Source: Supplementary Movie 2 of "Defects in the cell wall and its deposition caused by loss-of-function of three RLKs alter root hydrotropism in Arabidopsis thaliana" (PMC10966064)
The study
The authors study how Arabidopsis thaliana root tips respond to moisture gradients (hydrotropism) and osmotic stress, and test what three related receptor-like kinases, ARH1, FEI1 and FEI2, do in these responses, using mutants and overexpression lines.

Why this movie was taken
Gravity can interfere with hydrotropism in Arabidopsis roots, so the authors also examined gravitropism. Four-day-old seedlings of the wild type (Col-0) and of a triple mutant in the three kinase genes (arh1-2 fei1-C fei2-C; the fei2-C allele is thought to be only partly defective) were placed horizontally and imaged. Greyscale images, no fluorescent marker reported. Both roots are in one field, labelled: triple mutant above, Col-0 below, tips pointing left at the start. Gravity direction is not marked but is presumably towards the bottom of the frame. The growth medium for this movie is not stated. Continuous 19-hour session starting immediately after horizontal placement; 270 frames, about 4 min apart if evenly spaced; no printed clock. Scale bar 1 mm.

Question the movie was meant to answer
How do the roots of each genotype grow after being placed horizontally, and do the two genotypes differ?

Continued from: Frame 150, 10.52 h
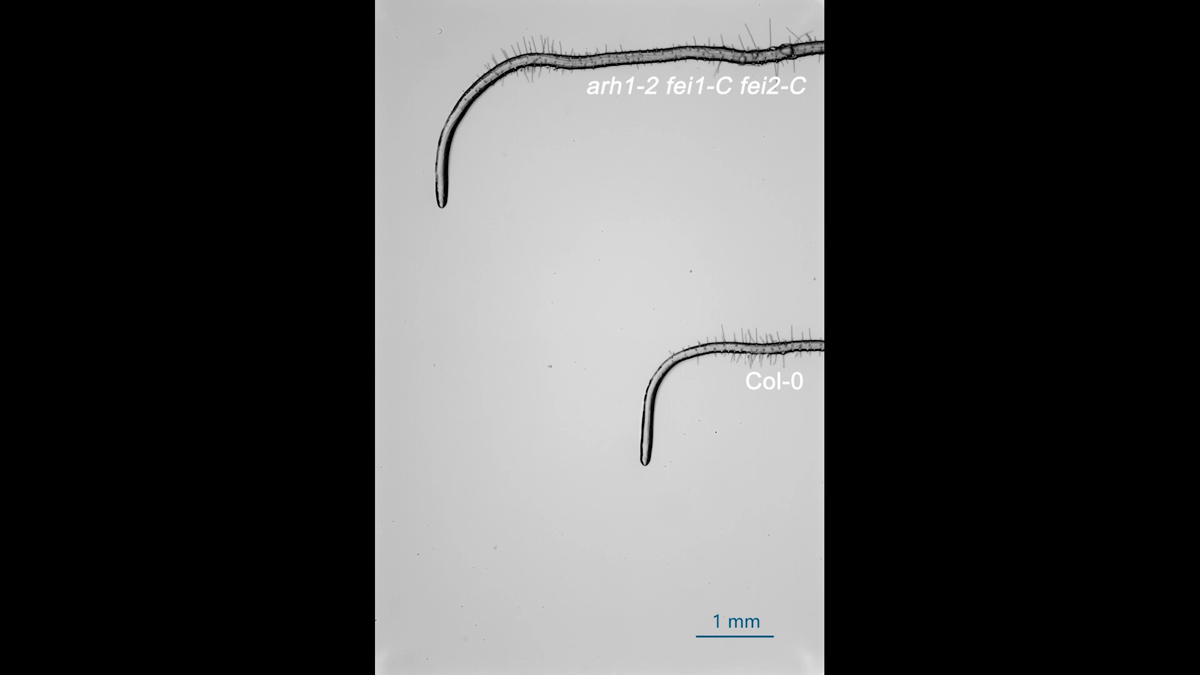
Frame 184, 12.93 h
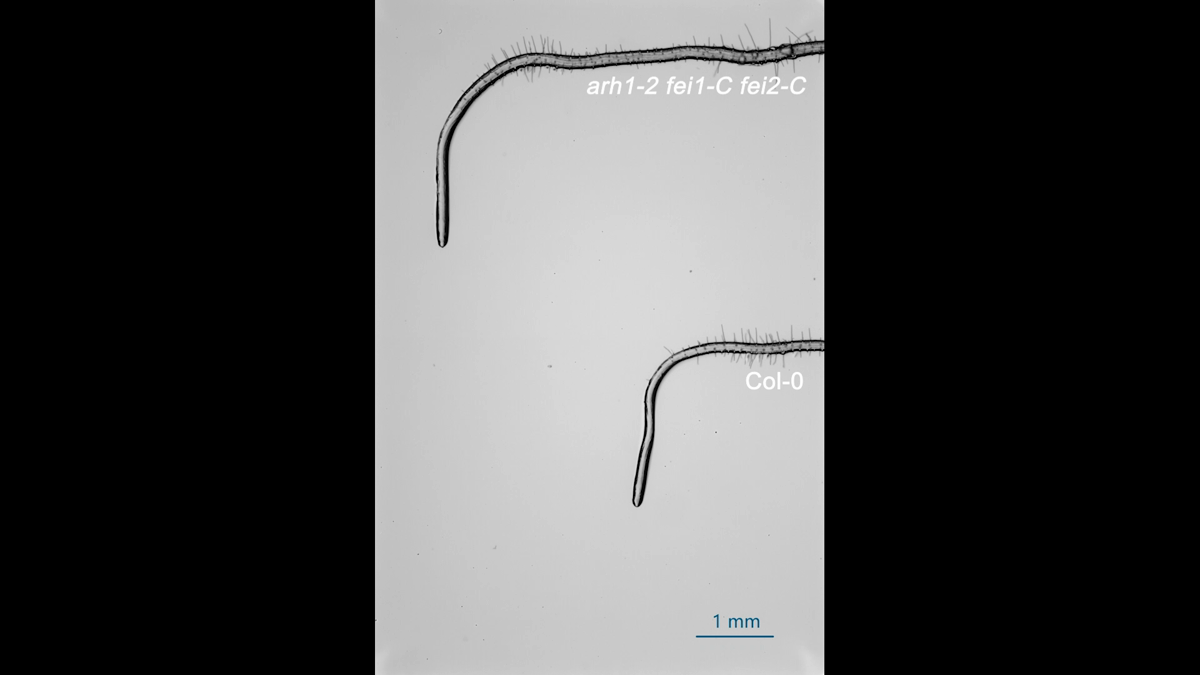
Both roots keep elongating at full pace, but Col-0 has drifted off vertical, so my reading that it had settled into straight growth was premature. From the start of this interval until about 11.7 h its apex swings slowly back toward its original heading, then holds roughly 8 to 10° from vertical. Meanwhile, the tissue just behind straightens and then bows slightly the other way, leaving a shallow S. This S is made partly after the apex has passed: tissue a few tenths of a millimetre behind the tip keeps shifting sideways. Opposite flanks of the elongating tissue have therefore expanded unequally in opposite senses at neighbouring positions along the root. This could be counter-bending after the turn, nutation, or waving from contact with the medium; a small tilt may be too weak a gravity signal to correct it quickly.

The mutant's apex stays within a degree or two of vertical. Its tip advances about 0.50 mm and Col-0's 0.55 mm, or 0.21 and 0.23 mm per hour, so growth remains equivalent. Col-0's wobble in a single root does not show that the mutant is more gravitropic, but its own response remains intact.

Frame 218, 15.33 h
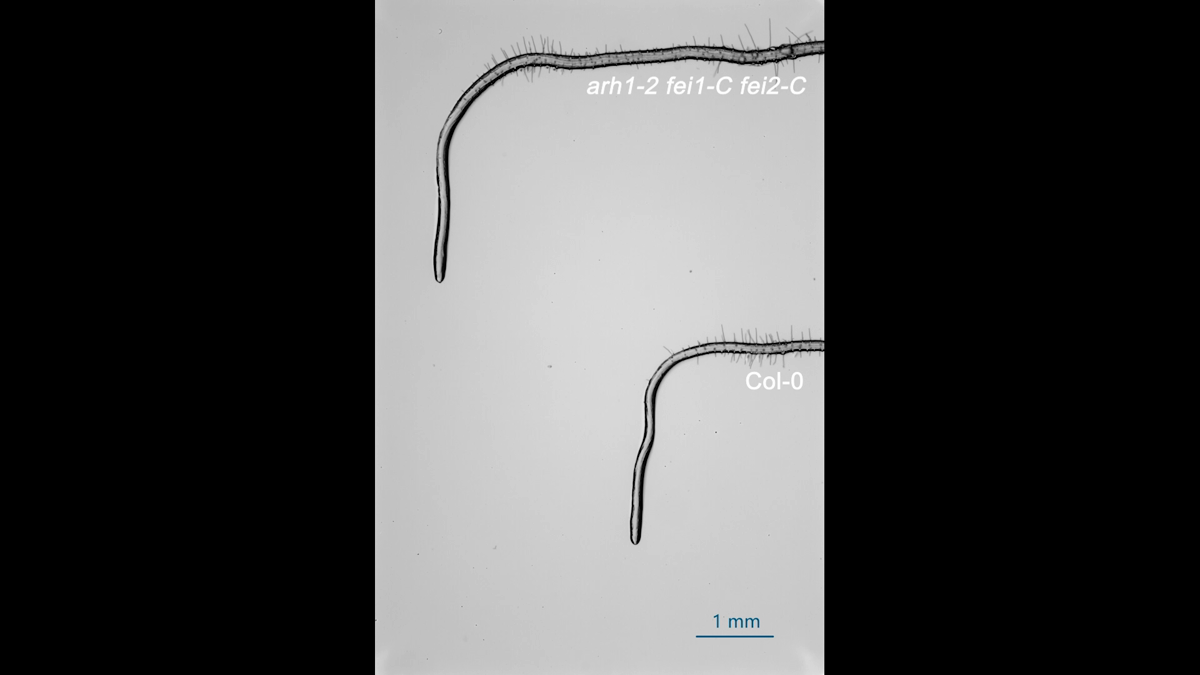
Col-0 is correcting its earlier detour, while the mutant now develops a smaller one. Col-0's apex, about 8 to 10° off vertical at the start, swings gradually back to within roughly 3°, leaving the kink in tissue that is close to finishing elongation. Renewed gravity-driven auxin asymmetry is the likely cause, though a nutation returning by itself would look similar. From about 13.3 h, the mutant leans toward its original heading, forming a faint S behind the tip: tissue about half a millimetre back comes to lie roughly 6° from vertical, while the very apex stays within 2 or 3°. Wobble after reorientation therefore occurs in both roots, weakening any reading of it as specific to Col-0.

Growth remains matched: the mutant's tip advances about 0.46 mm and Col-0's 0.49 mm, both near 0.2 mm per hour.

Visible hairs now end about 2.5 mm behind the mutant's tip and 2 mm behind Col-0's, two to three times farther than at the start. Hair emergence has lagged behind elongation in both genotypes, perhaps through changed contact with the medium or local moisture, so it does not distinguish the mutant.

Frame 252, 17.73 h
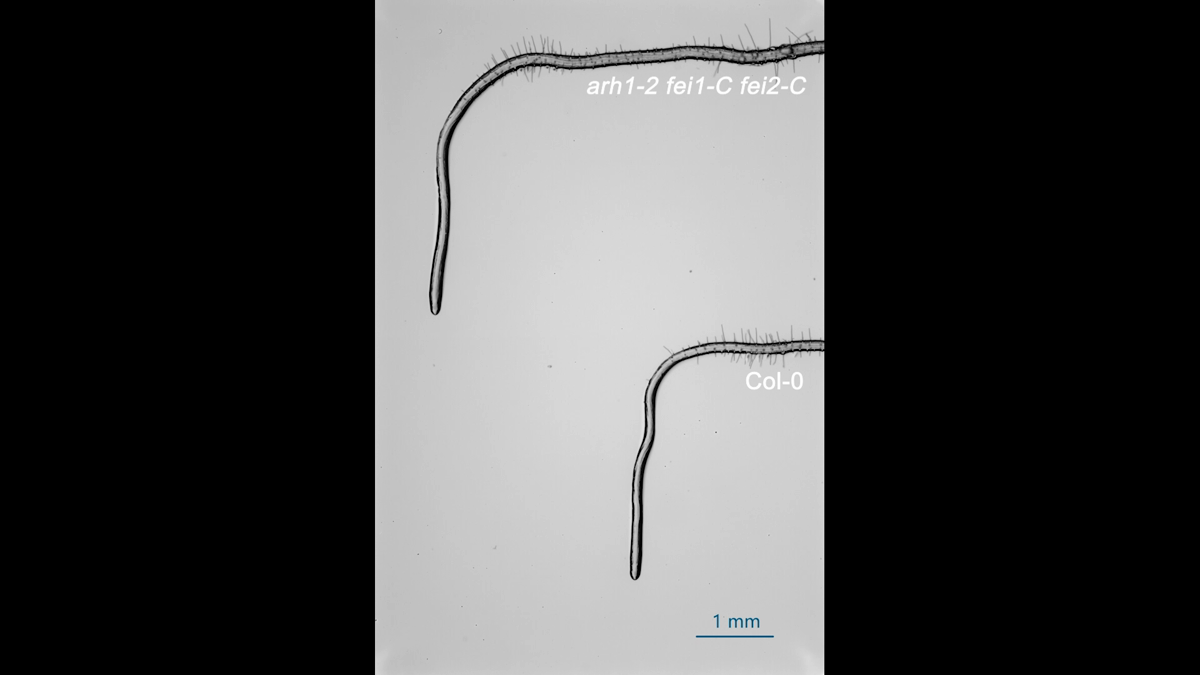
Both roots keep extending downward while making small steering adjustments, now out of step with each other. Col-0's apex has finished its correction and descends with almost no sideways drift, and its old kink holds its position. That supports the idea that cells there have stopped elongating and fixed the bend in the root. The mutant instead continues its lean: its tip travels along a path about 7° from vertical toward its original heading, comparable to Col-0's earlier detour. Its very apex nevertheless points only 2 to 4° off vertical throughout, steeper than the direction in which it travels, while tissue about a millimetre behind comes to lie 8 or 9° off. The apex may be steering toward gravity while uneven expansion behind it keeps carrying it outward, though neither auxin nor cell expansion is visible.

The mutant's tip advances about 0.42 mm and Col-0's 0.46 mm, roughly 0.18 and 0.19 mm per hour. Both are slightly slower than before, but the difference between them is too small to assign to genotype.

No obvious new hairs emerge on the descending segments, so the bare zone lengthens in both roots, still without separating the genotypes.

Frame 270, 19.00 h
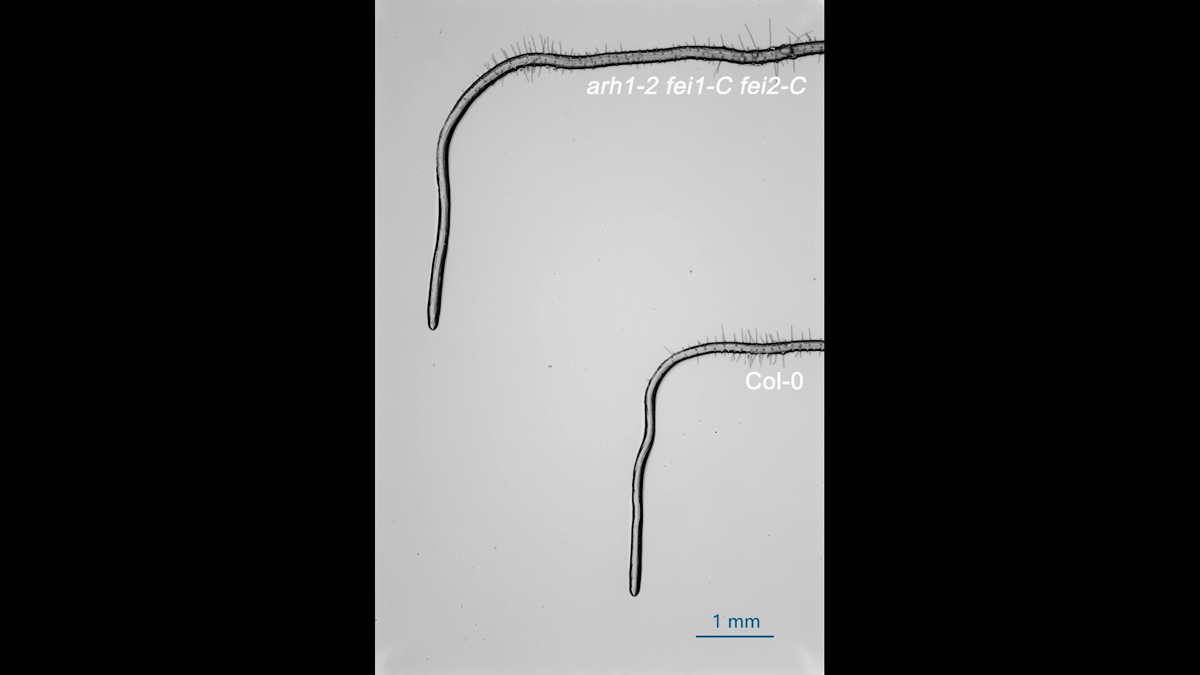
Both roots end the session still growing downward by cell expansion behind the tip, and the mutant has not corrected its lean. Its tip advances about 0.2 mm but keeps drifting toward its original heading, along a path 8 to 10° from vertical, although its very apex still points more steeply than that. A tilt this small may give too weak a gravity signal for a prompt response, or nutation may be opposing it. Col-0 descends within a few degrees of vertical, its old kink unchanged.

Elongation is roughly 0.15 mm per hour in the mutant and 0.17 in Col-0, continuing a mild slowdown in both, perhaps from changing water supply or conditions in the medium.

Over 19 hours, both roots sensed gravity, bent and reached near-vertical at similar times and growth rates, although the mutant led during mid-turn. Losing ARH1 and FEI1, with FEI2 probably only weakened, therefore causes no obvious gravitropic defect here, although one root each cannot exclude a subtle one.

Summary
In Arabidopsis generally, amyloplasts settling in the root cap redirect auxin to the lower flank, where it restrains cell elongation while the upper flank lengthens. Neither sensor nor auxin is visible here; the movie shows the growth response. Both roots were elongating and had probably begun to turn by 0.28 h, had tilted 6 to 7° by 0.5 h, and were bending quickly until about 1.2 h. They then turned more slowly: the mutant at about 9° per hour and later 5 or 6°, Col-0 at 6 to 9° and then 11 or 12° between about 6 and 7.5 h. Both reached about 80° below horizontal near 8 h and near-vertical by about 10 h. Maturing cells fixed the first bend in place while younger cells ahead continued steering. After that, growth was mainly straight down, with small detours: Col-0 leaned 8 to 10° between about 10.5 and 13.5 h, then corrected; the mutant began leaning at about 13.3 h and was still travelling 8 to 10° off vertical at 19 h. Elongation averaged near 0.2 mm per hour in both, adding about 3.7 mm in the mutant and 3.5 mm in Col-0, and slowed mildly late.

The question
Both genotypes kept growing, curved downward and came close to vertical, with no obvious difference in onset, growth or final direction. Frames from 0.28 to 0.92 h show similar onset from nearly equal starting angles; 3.32 and 5.72 h show the mutant about 10° ahead, along with faster elongation; 8.12 h shows that Col-0 has caught up by turning faster; 19.00 h shows both nearly vertical. The movie answers partly. It clearly shows that this triple mutant root can respond to gravity, but one root each cannot exclude a modest difference. FEI2 is probably only weakened, so the movie does not show that the kinases are dispensable. Hydrotropism is not tested here.

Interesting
First, new hairs appeared on the bends but not obviously on the descending segments, leaving about 3.2 mm bare in the mutant and 2.7 mm in Col-0 by 19 h. A Col-0 root in the study's hydrotropism movie, never turned through 90°, also ends with a hairless stretch of more than 2 mm, so reorientation is probably not the cause. Altered moisture, contact or light could suppress hairs, or they may be too short to resolve. I am confident of the absence at this resolution, not the cause. Higher magnification and controlled humidity or agar contact would test it.

Second, the mutant root is thicker than Col-0 (about 0.18 against 0.15 to 0.16 mm at the start), and the newly grown segments of both are thinner than the older root by 10 to 15%. Mild radial expansion would fit the FEI pathway's role in cellulose synthesis (PMC4032291), and later thinning could reflect water supply, but focus and contact with the medium could alter apparent width. Confidence is low; cell outlines in confocal sections of many roots would decide.

Third, both roots bowed slightly upward just behind the first bend, and both later deviated from vertical toward their original heading, Col-0 about 3 h before the mutant. These could be counter-bending, nutation or contact-driven waving; in one model of roots on agar, tip friction buckles the stretch not yet anchored by hairs (PMC9187721), and that stretch lengthened here. The direction is clear, but two roots could agree by chance. Testing needs many roots, mirrored starting orientations, unturned controls and an auxin reporter.

